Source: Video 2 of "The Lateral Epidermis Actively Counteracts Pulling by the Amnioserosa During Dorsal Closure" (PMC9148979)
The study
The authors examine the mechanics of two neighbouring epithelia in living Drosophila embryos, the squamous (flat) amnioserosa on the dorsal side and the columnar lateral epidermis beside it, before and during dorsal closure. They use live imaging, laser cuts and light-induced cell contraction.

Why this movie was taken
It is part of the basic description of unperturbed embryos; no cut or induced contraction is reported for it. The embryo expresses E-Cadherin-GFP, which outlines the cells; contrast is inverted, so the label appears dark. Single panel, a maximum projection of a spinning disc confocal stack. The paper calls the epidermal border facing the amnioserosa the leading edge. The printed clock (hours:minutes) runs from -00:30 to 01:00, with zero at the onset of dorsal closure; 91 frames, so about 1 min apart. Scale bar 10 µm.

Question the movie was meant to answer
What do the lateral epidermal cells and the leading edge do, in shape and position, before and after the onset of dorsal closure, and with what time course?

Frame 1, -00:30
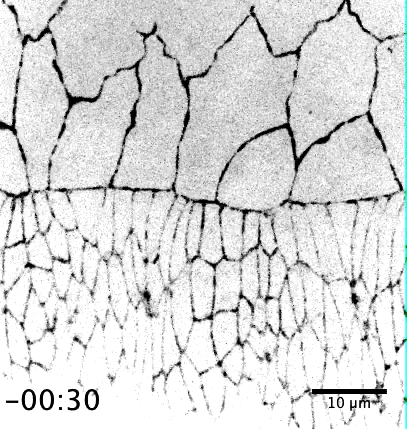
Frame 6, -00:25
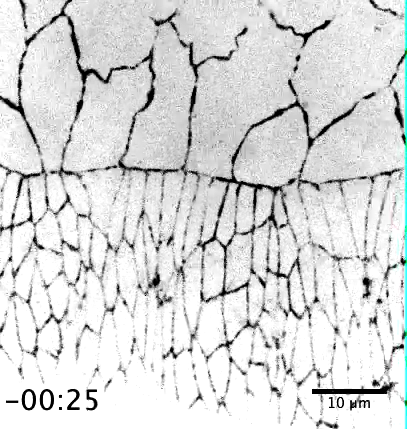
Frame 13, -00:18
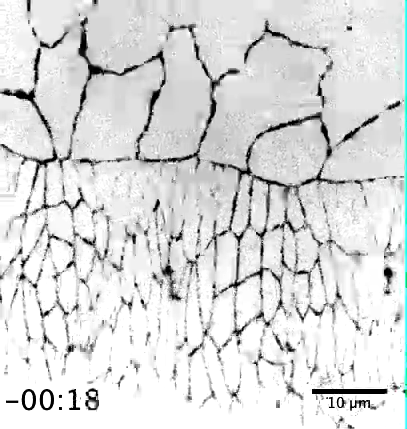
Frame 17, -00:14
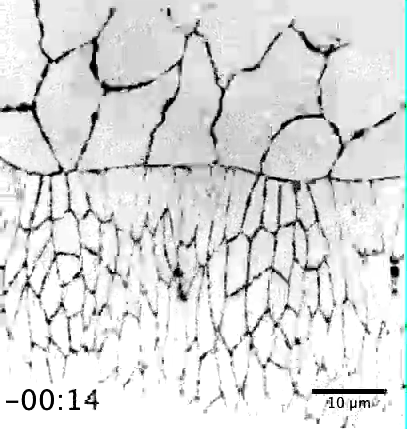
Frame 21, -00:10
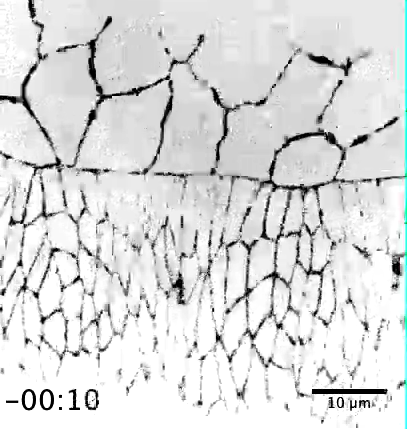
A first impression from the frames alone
Edge amnioserosa cells shrink well before the epidermis stretches or the edge advances. Seen: the taller edge cells lose nearly a third of projected area and the small cell almost half by 00:00. The edge shows no advance beyond shared tissue movement, dorsal-most cells gain about 1 µm or less, and the gap from edge to upper E-Cadherin patch is still near 15 µm at 00:09. It starts to grow only around 00:13. Inference: if the shrinkage is real, the shortfall must be made up elsewhere, by more dorsal amnioserosa cells being stretched or by tissue turning out of view. An epidermis that resists the pull and yields only past a threshold would give this delay; so would rolling or curvature. Known: amnioserosa contraction is thought to pull the epidermis, so a lag between contraction and stretch bears on whether the epidermis is passive.

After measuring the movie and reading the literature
Covering-tissue cells flatten before neighbouring skin clearly stretches
In one fly embryo, five of five measured cells of the thin covering tissue that touch the skin's edge lost 15-47% of their visible area in the half hour before closure was said to begin, while the skin beside them changed little, but a flat projection cannot show how much of the loss is true shrinkage and a second embryo did not show it.

Two things first. The decisive test, areas corrected for curvature, cannot be run because only a projection exists. And the one other unperturbed movie does not repeat the effect: in Video1, 1 of 3 tentatively matched edge cells shrank from -10 to 0 min and 2 of 3 grew.

Dorsal closure is thought to be driven by the amnioserosa contracting and pulling the epidermis over it. In this embryo the amnioserosa cells at the border do become smaller in projection before the stated onset: 5 of 5 traced cells, by 15-47% from -30 to 0 min, the four larger ones by 26% together. A per-frame watershed agrees in 4 of 4 cells (20-42%). They become shorter dorsoventrally, not narrower.

Meanwhile the edge hardly advances on its own. It rises 2-3 um in the frame, but mostly in a jump shared with an E-Cadherin patch in the epidermis. From about -13 to -2 min it moves 0.5 um, and the edge-to-patch gap grows only 0.6 um before zero, bending upward at +17.7 min (95% 15.0-20.6). The first reader's observation therefore holds. The limit is the front row: 3 of 3 hand-read walls are longer at 0 than at -30, about 10%, within a scatter nearly as large, and the paper's three-embryo Fig 1F shows a similar gain in first and third rows, with the second row waiting until about +15. A clean delay for all epidermis is not shown.

The cause is untested. Edge advance cannot account for 4-8 um of lost height; the cells' dorsal boundary also comes down in the image. Simple rolling is unlikely on plausible geometry, but local doming or tucking is open, and dorsal junctions do fade. True contraction is about as likely, slightly favoured. A yield threshold in the epidermis is less likely: contraction induced in three amnioserosa cells at this stage moves the edge about 5 um in 5 min, and in one cell a mean 1-2 um, though these contractions are stronger than natural ones.

The source paper shows the shape change in Fig 1C without measuring it, and describes whole-amnioserosa area as roughly constant at this stage. The nearest other paper opened, PMC4656187, already separates an early phase from the onset of net area loss; anisotropic, accelerating contraction is in PMC3997421. What remains new is one embryo's numbers. Worth testing: surface-unwrapped areas of border and inner rows in several embryos.

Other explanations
1. Geometry as main cause (local doming, tucking or turning of the edge row), about 40%. FOR: loss is all along the curving axis; dorsal junctions fade from frame 8, as if leaving the stack; edge hardly advances; Video1, seen from above, lacks the loss. AGAINST: simple rolling is unlikely: with an assumed 90 um radius, 3 um of edge motion gives a height ratio of 0.98 at 30 degrees tilt, 0.88 at 60, 0.73 at 70, and by itself would not lower the cells' dorsal tops while the edge rises. This calculation does not bound local doming. No z data.
2. Epidermis yields only past a threshold, about 8%. FOR: gap break at +17.7 min; at the elliptical stage recoil is greater away from the amnioserosa. AGAINST: induced contraction of three amnioserosa cells at that stage moved the edge about 5 um in 5 min, and a single cell falling below half area gave a mean 1-2 um with wide spread (Fig S1; the authors call it not obvious); these are faster, stronger contractions than the natural one, so not a strict refutation.
3. Dorsal amnioserosa cells stretched to fill the shortfall, about 4% as sole cause: out of frame, untested.

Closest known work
Nearest opened besides the source: PMC4656187 (passages): an 'early dorsal closure' phase of about 45 min after germband retraction precedes onset of net amnioserosa area reduction, which sets its zero. Same: staged amnioserosa area against closure. Differs: no edge row against epidermis in the passages read. PMC9148979 (source): same embryo, epidermal time course plotted, edge amnioserosa area not. PMC3997421 (opened, passages): anisotropic amnioserosa strain rate through slow then fast phases; stretched cells read as epidermal resistance. PMC3208594 (opened, passages): amnioserosa contraction correlated with epidermal elongation. PMC3174941 (opened, passages): stage 13 pulsations. Recalled only, not opened: Gorfinkiel 2009, Solon 2009 (edge rows contracting earlier than central ones), a lead. Left as new: only the numbers for five edge cells in one embryo against its own edge and gap.

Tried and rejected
Chained affine registration of the epidermis: gave 1.07 (top band), 0.94 (middle band), 1.01 (whole) dorsoventral length at about -2 min, so middle rows if anything shortened; but it failed its positive control (whole band 1.14 at +54 where the gap gives about 1.5) and is not used either way. It also gave about 10% anteroposterior widening by 0, likewise unused. B polygon at +21 collapsed. In Video1, P at +10 leaked, R and Q at +20 and +30 routed badly, and Q at +5 reads 165 um2, so identities are doubtful. Edge tracker drifts at x 320-400 after +3 min, excluded. No duplicate consecutive frames. D's dorsal outline is partly bridged across faded junctions. My first filing said the edge crept 3 um and so matched the amnioserosa loss in time; checking a check shows most was a joint shift with the patch, so that is withdrawn.

